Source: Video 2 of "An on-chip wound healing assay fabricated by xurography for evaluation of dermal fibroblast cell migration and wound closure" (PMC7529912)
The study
The authors build a chip with eight small culture channels in layered silicone (PDMS) between glass slides. Human dermal fibroblasts (pooled primary cells from juvenile foreskin) are grown to a confluent layer on collagen I. A flexible circular membrane, 1.4 mm across in the centre of each channel, is pressed onto the cells by air pressure (5 bar, about 10 s) to make a wound. The authors test how growth factor, inhibitors and serum level affect the cells afterwards.

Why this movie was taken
It is part of the basic description of the on-chip wounding method. It shows one channel (2.5 mm wide by design) with the circular wounding area in the middle, in phase contrast, with no fluorescent marker. There are 13 frames. The frame interval and total time are not stated for this movie and no clock is printed. The treatment is not stated either; standard growth medium is likely but unsure. Scale bar 200 µm.

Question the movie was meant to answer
What do the fibroblasts in and around the circular area do in the time after pneumatic wounding?

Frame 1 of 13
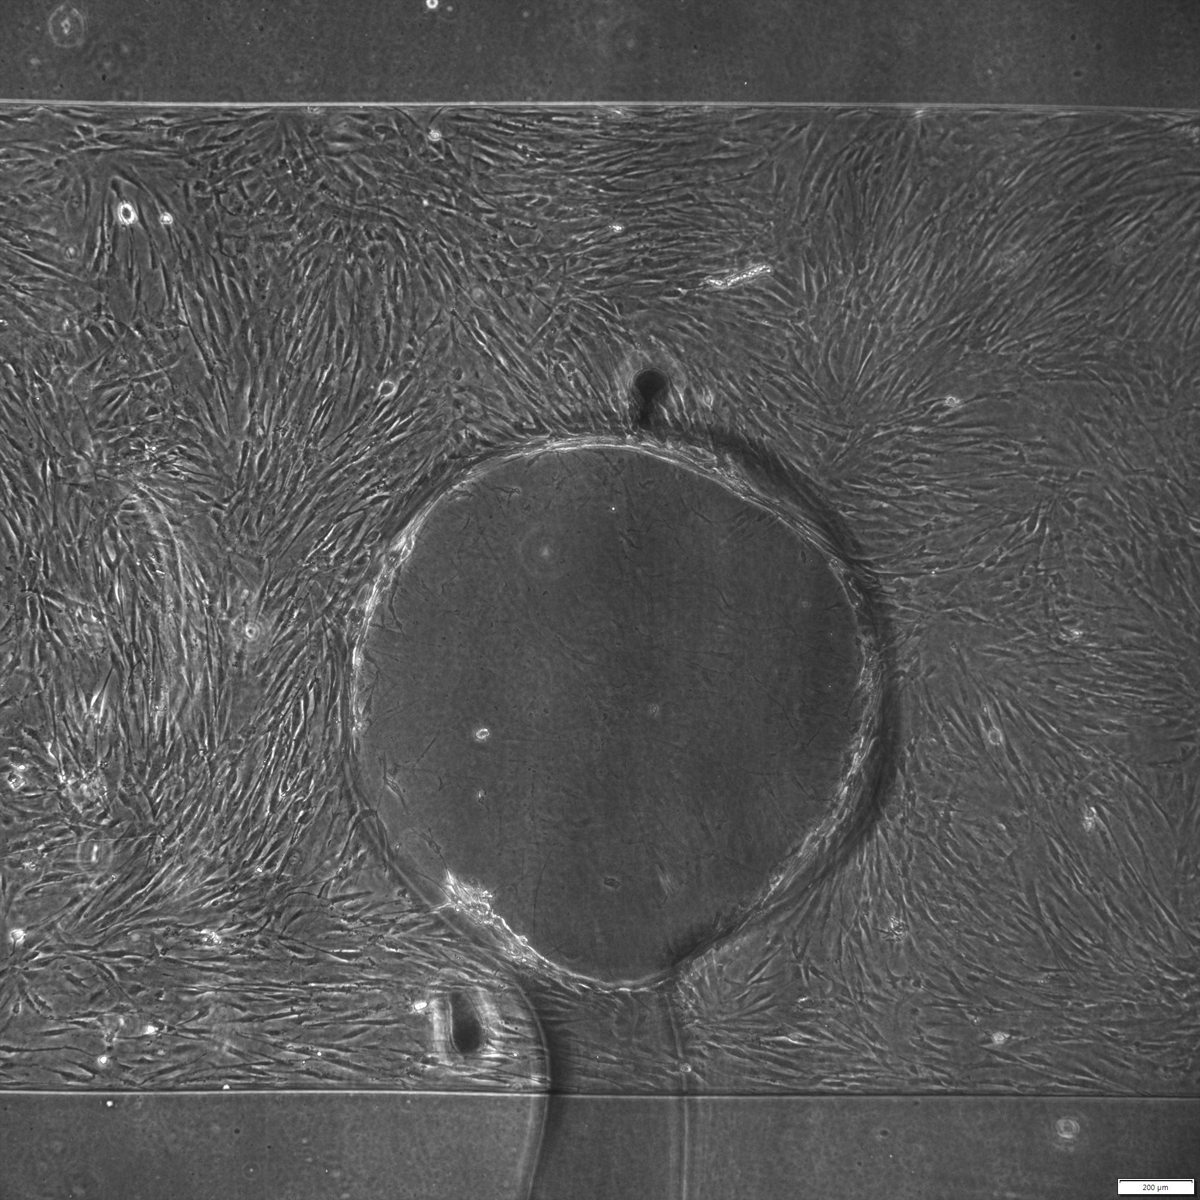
Human dermal fibroblasts form a confluent sheet on collagen I here, held to the matrix by integrin adhesions and pulled taut by actomyosin. They are spindle-shaped and, unlike epithelial cells, only loosely coupled, so crowding makes neighbours line up into swirling, locally parallel domains. In other fibroblast wound assays, losing neighbours frees the edge cells from contact inhibition; they polarise, extend Rac- and Arp2/3-driven lamellipodia into the gap and crawl in largely as individuals, with proliferation adding cells later. The experiment asks whether, and how, these cells repopulate a patch cleared by pressure.

The layer now looks freshly wounded. A disc about 1.3 mm across, slightly smaller than the membrane outline, has lost its dense cover, while the surrounding cells remain spread and aligned up to its border, so the damage seems confined to the compressed zone. Thin, faint strands inside the disc are probably remnants of crushed cells or retraction fibres, though a few flattened survivors cannot be excluded; one bright, rounded body left of centre is probably a dead or loosened cell. Bright, crumpled material along the rim, densest at one stretch, is probably torn cells and matrix pushed aside, although the membrane's edge also adds contrast there. On one flank the fibroblasts run roughly along the border, while on the opposite flank many point toward it, an orientation probably inherited from the confluent layer. Just outside the lower left and lower right rim, where differently aligned domains meet, spindles are already sparse. No broad advance into the gap is evident yet.

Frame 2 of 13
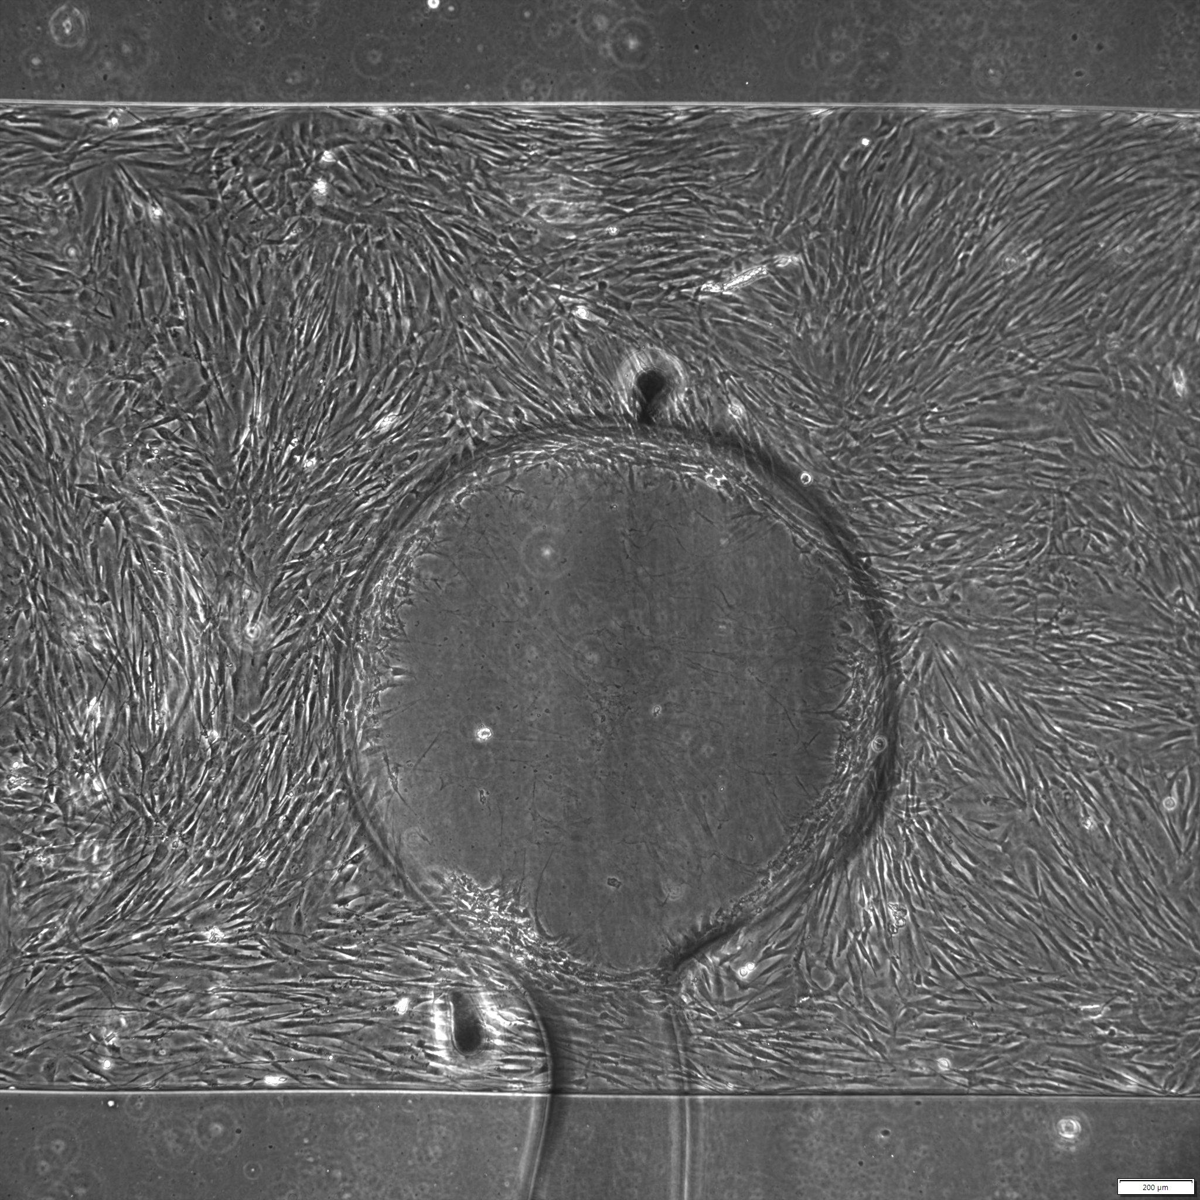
The surviving fibroblasts have begun to enter the wound from nearly the whole rim. A band very roughly 100 µm deep now lies inside the membrane outline, but rim material already covered part of it, so only about 40 µm is new ground. The ragged front has pointed processes reaching inward. This looks like edge cells polarising and crawling individually on remaining or newly deposited matrix. A contracting actin purse-string would probably leave a smoother margin. Some of the gain may be piled-up rim cells re-spreading after compression.

Reading the rim material as mostly torn debris now looks too simple: its densest patch has relaxed from a taut, crumpled fold into a broader granular band, so part of it was probably living, displaced cells, although the coarse granules may still be debris. The faint strands in the centre have not spread, which favours remnants over survivors.

Behind the front, cells have shifted and some rounded bodies have gone or appeared, possibly dividing or detached cells, but the aligned domains persist and no new gap opens. The sheet is therefore supplying migrants without visibly thinning, apart from the domain junctions outside the lower left and lower right rim that were sparse from the start.

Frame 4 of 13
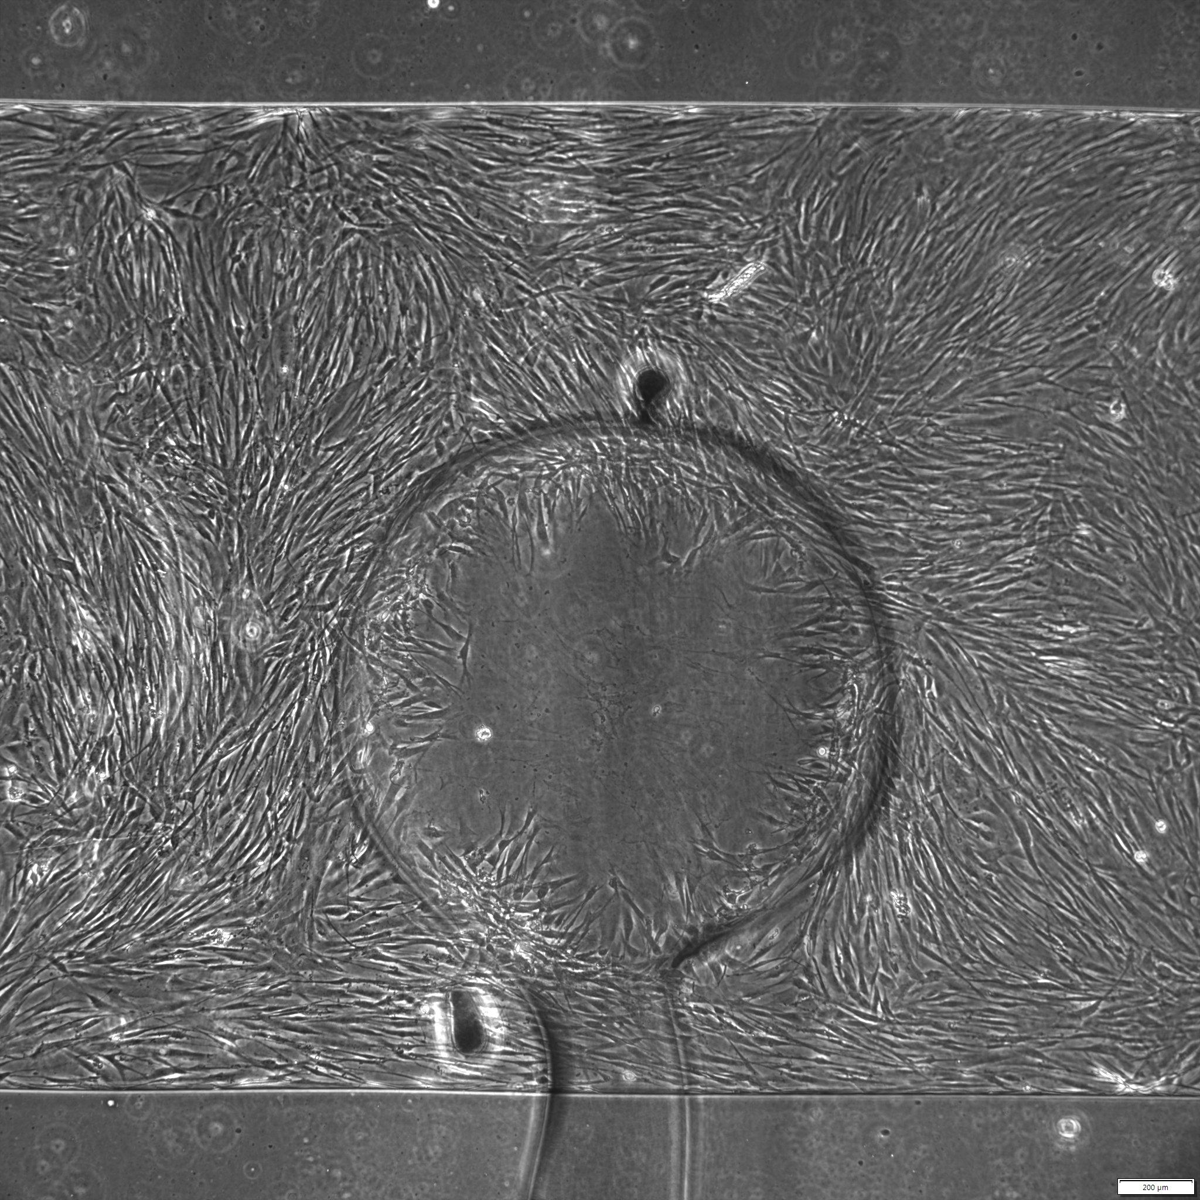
The fibroblasts are now invading the wound from all round the rim, and the leading cells have become elongated spindles pointing inward. Their tips lie roughly 200–300 µm inside the membrane outline along much of the border. The front has gained about 60 µm per frame since frame 2, rather more than in the first interval, and the open area has shrunk to about half. The front is comb-like, with bare substrate between neighbouring cells, which supports individual crawling over sheet-like or purse-string closure.

On the flank where cells outside run along the border, many cells inside point across it. Inherited alignment therefore does not fix their heading; contact inhibition of locomotion probably biases protrusion toward free space. One stretch of that flank lags, perhaps because fewer cells survived there or the matrix was damaged.

Spread cells now fan out of the crumpled patch while its coarse granules stay behind. At least some of it was probably alive, though followers may also have crawled through it from the sheet. The centre remains uncolonised. Behind the front the sheet stays dense, except outside the lower left rim, where the sparse domain junction now shows a smooth wedge of very flat cells. Scattered rounded cells may be dividing, but division's contribution cannot be judged here.

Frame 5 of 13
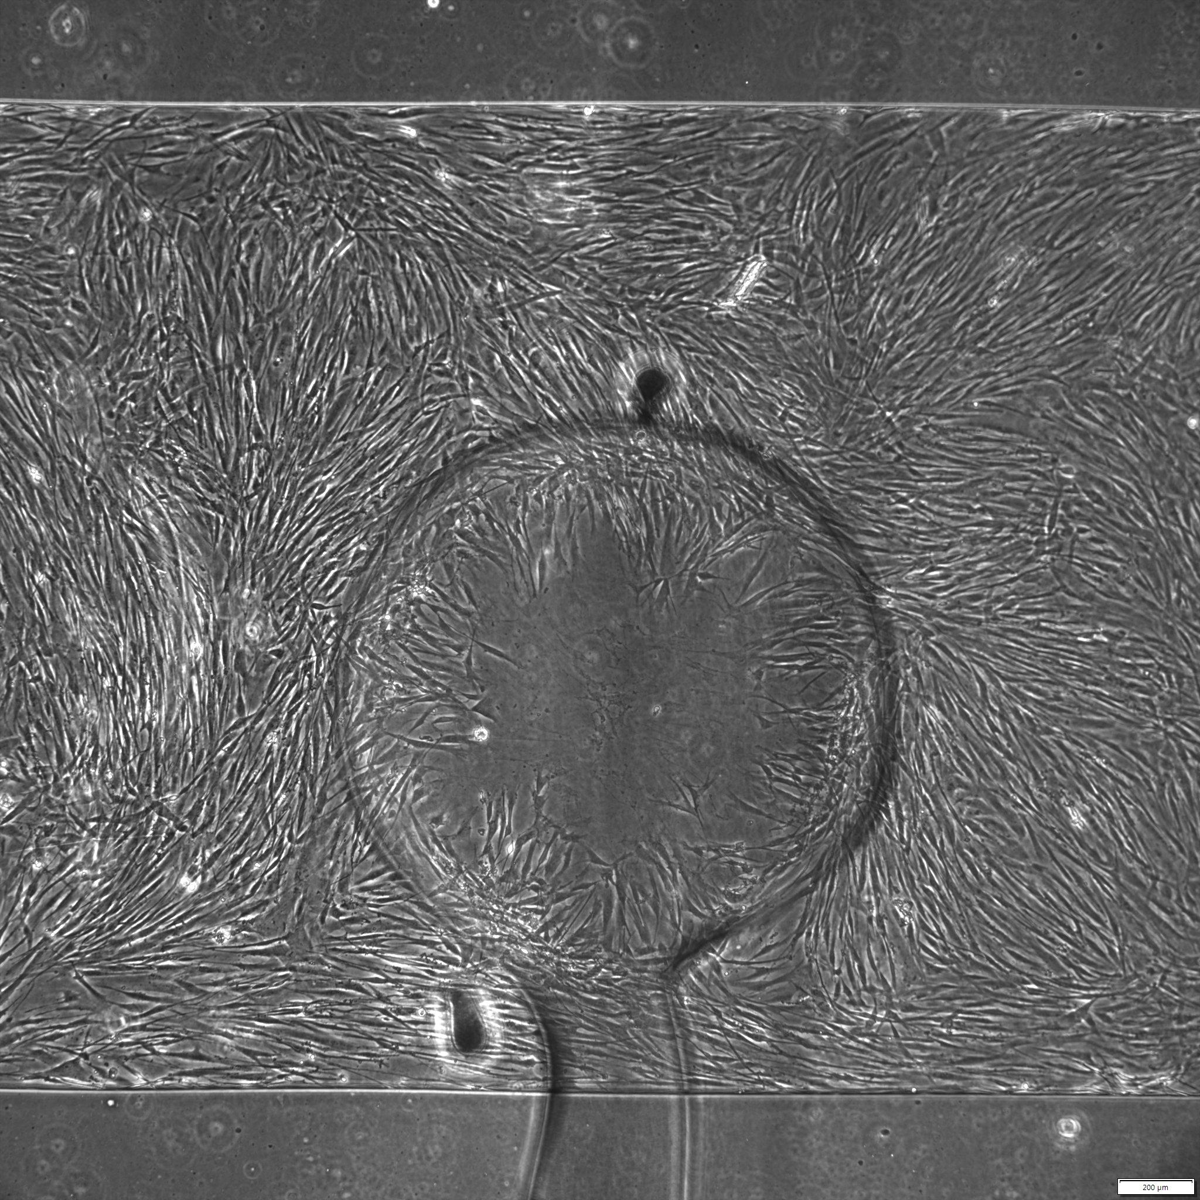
The fibroblasts keep crawling inward, and the cells behind them are now filling the invaded ring. The front has gained about 80 µm on average, and the radial spindles behind it are more tightly packed. Followers are therefore probably still entering from the sheet, which remains dense outside its sparse domain junctions. Rounded cells outside the wound change from frame to frame, but nothing here shows that division feeds the front.

A few leaders now sit ahead of their neighbours, including an almost isolated cell near the lower front with several processes. Such branching suggests that cells freed from crowding extend competing protrusions, while those packed behind stay bipolar and aligned.

The lagging stretch has gained little, and several cells there lie along the border. Poor orientation may thus add to cell loss or matrix damage as a cause, so the inherited alignment may matter locally more than I suggested. The centre remains uncolonised, its faint strands unchanged.

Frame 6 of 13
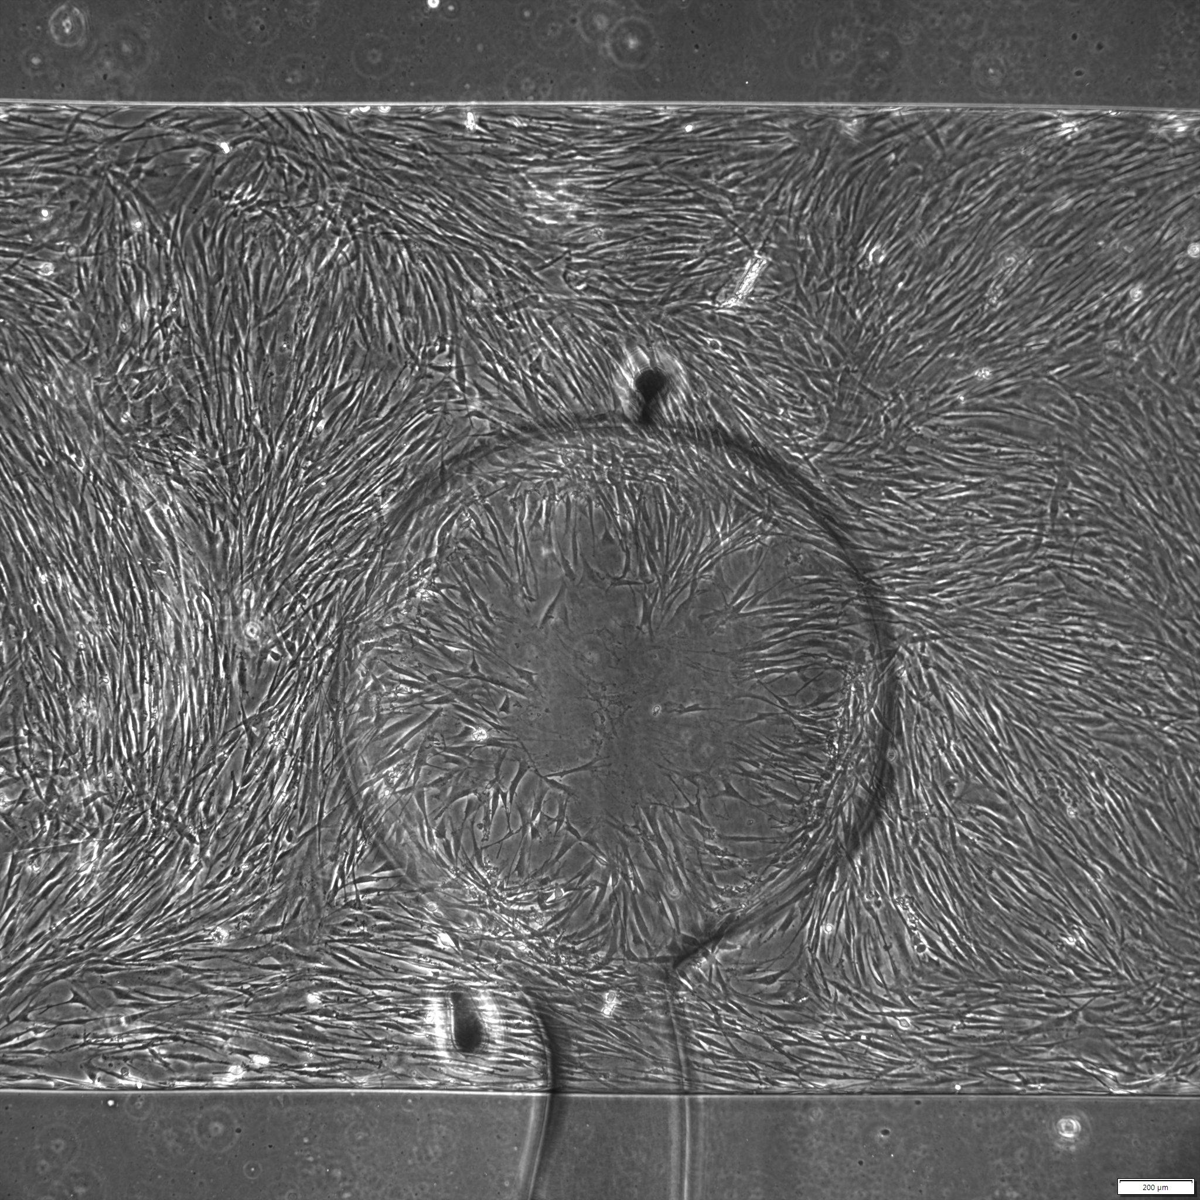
The fibroblasts have carried on inward from every side, so the bare area is now a small, irregular central patch of roughly 0.3 mm². The front has gained about 90 µm on average, the largest step so far, and the notch in the upper margin has partly filled. There is no slowing or smoothing of the edge.

The lagging stretch on the lower left flank has largely caught up. Cells now occupy its former bare bay, so that substrate can support migration. This weakens matrix damage as the cause and favours a shortage of well-oriented cells, since overcome. These cells are sparse, spread and often branched, while the crowded upper and right-hand cells remain parallel spindles. That contrast supports the idea that crowding keeps fibroblasts bipolar. One long, thin, branched process extends ahead from this flank, probably sampling several directions before its cell commits to one.

Behind the front the sheet stays dense outside its sparse domain junctions. Bright, rounded cells have become more frequent there, and a few lie as touching pairs, which fits division though it does not prove it. Followers probably still supply most of the cells reaching the front.

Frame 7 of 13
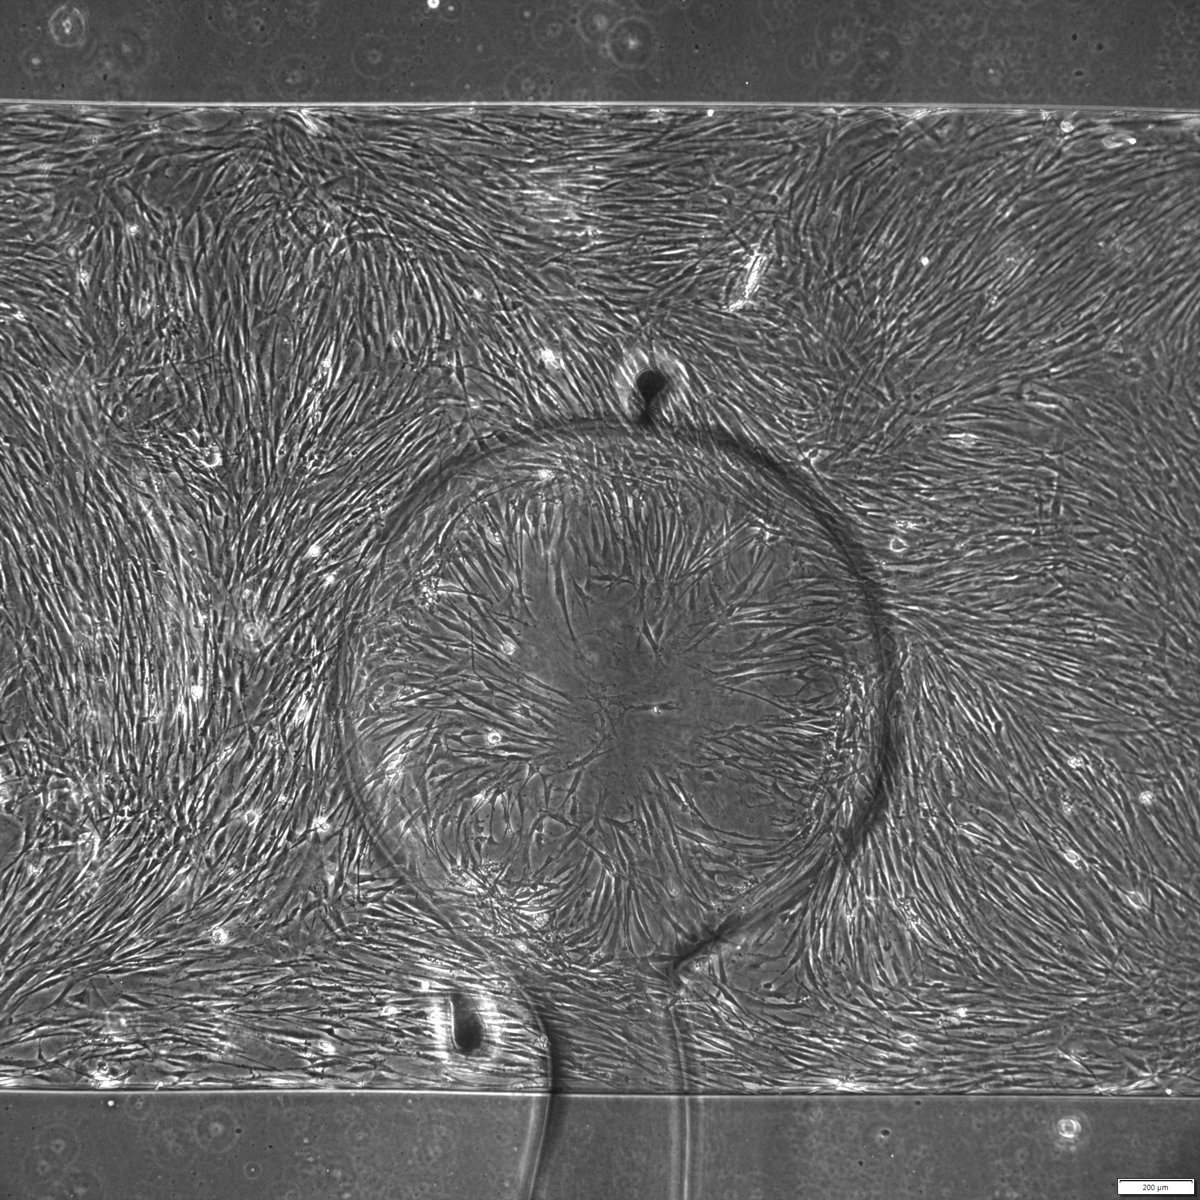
The fibroblasts are converging on the centre, and opposing fronts are now only about 300 µm apart at the narrowest. The gain was uneven, from roughly 40–50 µm above to about 140 µm on the left. The average was a little below the previous step, so the rise in pace has ended. Cells on the left have become more crowded, elongated and aligned toward the gap. On the lower left, however, many remain branched and curve around a thinly covered pocket, and the long branched process there is still ahead of its neighbours with its tip hardly advanced. Its cell has therefore not yet committed to a direction. The link between crowding and bipolar shape holds for the left stream but is untested in this sparse patch.

Closure remains uneven. Cells have filled much of the upper-right bay, while thinly covered pockets persist at the upper left and lower right, between neighbouring streams. Long processes from the right and a leader from above reach into the remaining patch, again unlike a contracting ring.

Two conspicuous bright, rounded cells lie within the repopulated ring toward the left. One is new and may be dividing. The other has lain there since frame 1 and has only now been nudged about 25 µm by the arriving cells, as a dead or loose cell would be. Rounded cells remain frequent in the surrounding sheet. No daughters can be followed, so migration still best explains the gain.

